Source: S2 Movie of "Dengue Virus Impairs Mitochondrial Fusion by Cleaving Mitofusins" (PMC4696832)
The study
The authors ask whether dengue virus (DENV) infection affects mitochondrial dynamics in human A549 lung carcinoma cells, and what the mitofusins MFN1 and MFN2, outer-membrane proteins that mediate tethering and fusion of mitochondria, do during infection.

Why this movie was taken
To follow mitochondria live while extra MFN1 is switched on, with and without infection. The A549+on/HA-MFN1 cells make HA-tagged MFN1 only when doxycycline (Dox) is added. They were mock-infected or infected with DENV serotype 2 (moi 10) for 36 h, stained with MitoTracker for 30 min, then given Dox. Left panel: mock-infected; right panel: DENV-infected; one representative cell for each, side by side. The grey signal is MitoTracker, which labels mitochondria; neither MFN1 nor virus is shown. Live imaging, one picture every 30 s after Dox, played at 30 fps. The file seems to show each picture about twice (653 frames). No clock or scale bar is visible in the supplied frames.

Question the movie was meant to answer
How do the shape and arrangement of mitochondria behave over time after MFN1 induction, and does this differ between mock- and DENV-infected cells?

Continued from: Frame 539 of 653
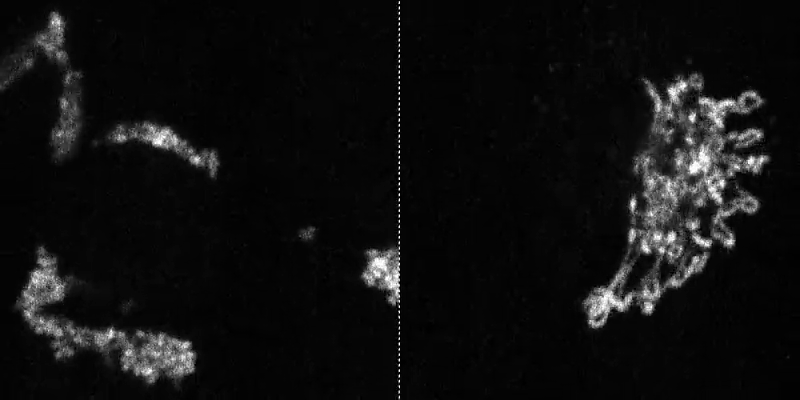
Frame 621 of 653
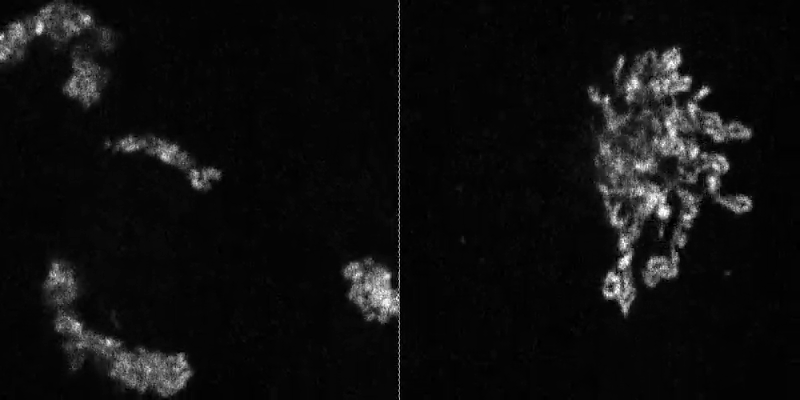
The infected cell keeps folding and redeploying its peripheral tubules over about 20 minutes. Its radial fingers first become a scalloped chain of loops, then pack together by about 7 minutes. Within the next 3 to 4, long, thin tubules shoot outward, one nearly straight, probably hauled along microtubules. They then coil back, and two later extensions at the lower margin appear and shorten into knobs within about 7 minutes, as if the pulling were brief.

The mock-infected cell keeps its joined arc, now apparently continuous for nearly 40 minutes, though its end narrows before a small hook. Nearby, probably in a neighbouring cell, the forked strand's arm retracts into a compact clump.

The mock cell's mitochondria hold a packed state instead of a longer network: they fill about a third of the area they covered at baseline, with few distinct tubules, whereas the infected cell's main mass still fills about two-thirds of its own. In other cells, excess mitofusin clusters mitochondria (PMC9076876), so MFN1 might help maintain this by about 155 minutes, but packing began too early to be its work alone, and focus, stress and crowding remain alternatives.

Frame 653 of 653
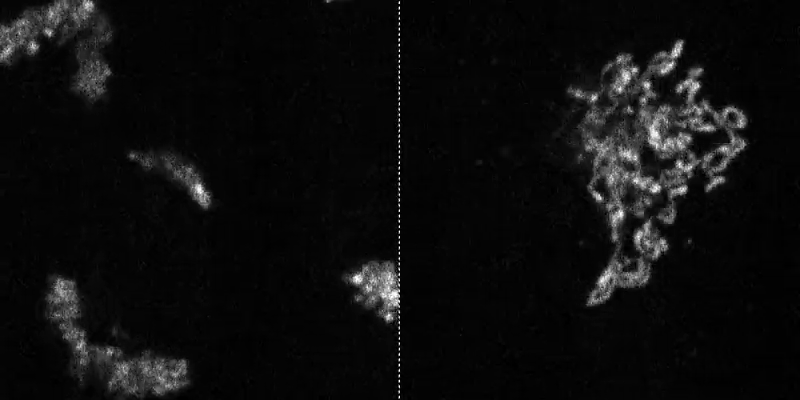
The infected cell keeps redeploying looped tubules to the end. Over about 8 minutes, fingers on its far margin extend and within 3 minutes are bridged by a thin arc. The arc thickens, splits into rounded loops and partly re-forms, too briefly to separate fusion and division from overlap. The two lower stalks keep ringed ends as their shafts narrow, until one finishes as a tapered, looped tip, probably still under motor pull.

The mock-infected cell draws the hook at the end of its joined arc inward within about 4 minutes, leaving a short, smooth, tapered mass. Its other mitochondria stay densely aggregated and separate.

By about 163 minutes, the contrast is compact aggregation in the mock cell against open, mobile tubules in the infected one. MFN1-driven clustering blunted by infection would fit, since the DENV protease NS2B3 is reported to cleave both mitofusins (PMC13392929). However, the mock cell had begun to condense before much new MFN1 could be expected, and its mitochondria were the less mobile from the start. MFN1 is not shown, and there is no no-Dox control.

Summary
Mitofusins tether and fuse mitochondria, DRP1 divides them, and microtubule motors move them. At baseline the mock-infected cell held long, looping tubules around a probable nucleus, while the infected cell mixed branched tubules with rods, rings, clumps and scattered pieces. The mock mitochondria condensed gradually from the start: they covered about 70% of their baseline area at 36 min, 45% at 66 min and a third at the end, and lost most distinct tubules. Their perinuclear strand parted at about 62 min, leaving two groups. The upper group touched a small outlying mitochondrion at about 109 min, let go by 114, and met it again at about 117; the two then stayed together to the end.

The infected cell repeatedly packed and unpacked its mitochondria, sending out hairpins, stalks and rings and withdrawing them within minutes, probably through motor pulling. A mitochondria-free pocket opened by 70 min and filled by 76. Its main mass held its area for about 40 min and then shrank, to about two-thirds, but its loops and tubules stayed open and distinct.

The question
The movie answers this partly. After Dox, the mock cell goes from looping tubules (frame 1) through denser clusters (147, 283) to compact, smooth-edged aggregates (433, 653); a neighbouring mock-treated cell packs its long strands into a dense wedge by about 57 min. The infected cell keeps resolvable, mobile loops throughout (147, 433, 653). This is consistent with MFN1-driven clustering or fusion that infection blunts, possibly because the DENV protease cleaves mitofusins (PMC13392929). Four things weaken that reading. Condensation begins within the first half hour, early for new protein. Mock mitochondria are less mobile than infected ones from the first minutes, so the cells differed at baseline. MFN1 is not shown. There is no no-Dox control, and doxycycline itself can disturb mitochondria (PMC3669316), although both cells received it. In the study's other movie, of A549 cells at 24 h without MFN1 induction, mock mitochondria mostly stay separate and do not aggregate, but its duration is not stated. Neither cell here clearly builds a longer network, and dense aggregates cannot be told apart as fused or merely tethered.

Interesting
1. The infected cell's peripheral tubules cycle between hairpins, stalks and clumps, while its centre is often steadier. This could mean motors act mainly on less crowded or less tethered mitochondria. The cycling is clear; the mechanism is a guess. Test: image microtubules with mitochondria, and inhibit KIF5B or dynein.

2. The mock cell's upper group loses one partner at about 62 min, and tries another for about 3 min before keeping it for some 45. A failed first contact followed by a lasting one is what tethering before fusion might look like. Attachment is likely; fusion is uncertain. Test: photoactivate matrix GFP in one partner. Spread into the other would show fusion, and confinement would suggest tethering only.

3. The scattered pieces around the infected cell's main mass fall from over ten to about five by 17 min and are gone by about 87 min, and both cells end with mitochondria in a smaller area. Both may be drawing mitochondria inward through cell contraction, stress or light damage, which would mimic part of an MFN1 effect. I am moderately sure of the pattern, though focus loss and fading dye could contribute. Test: take z-stacks with a cell-outline marker, at lower light, with and without Dox.

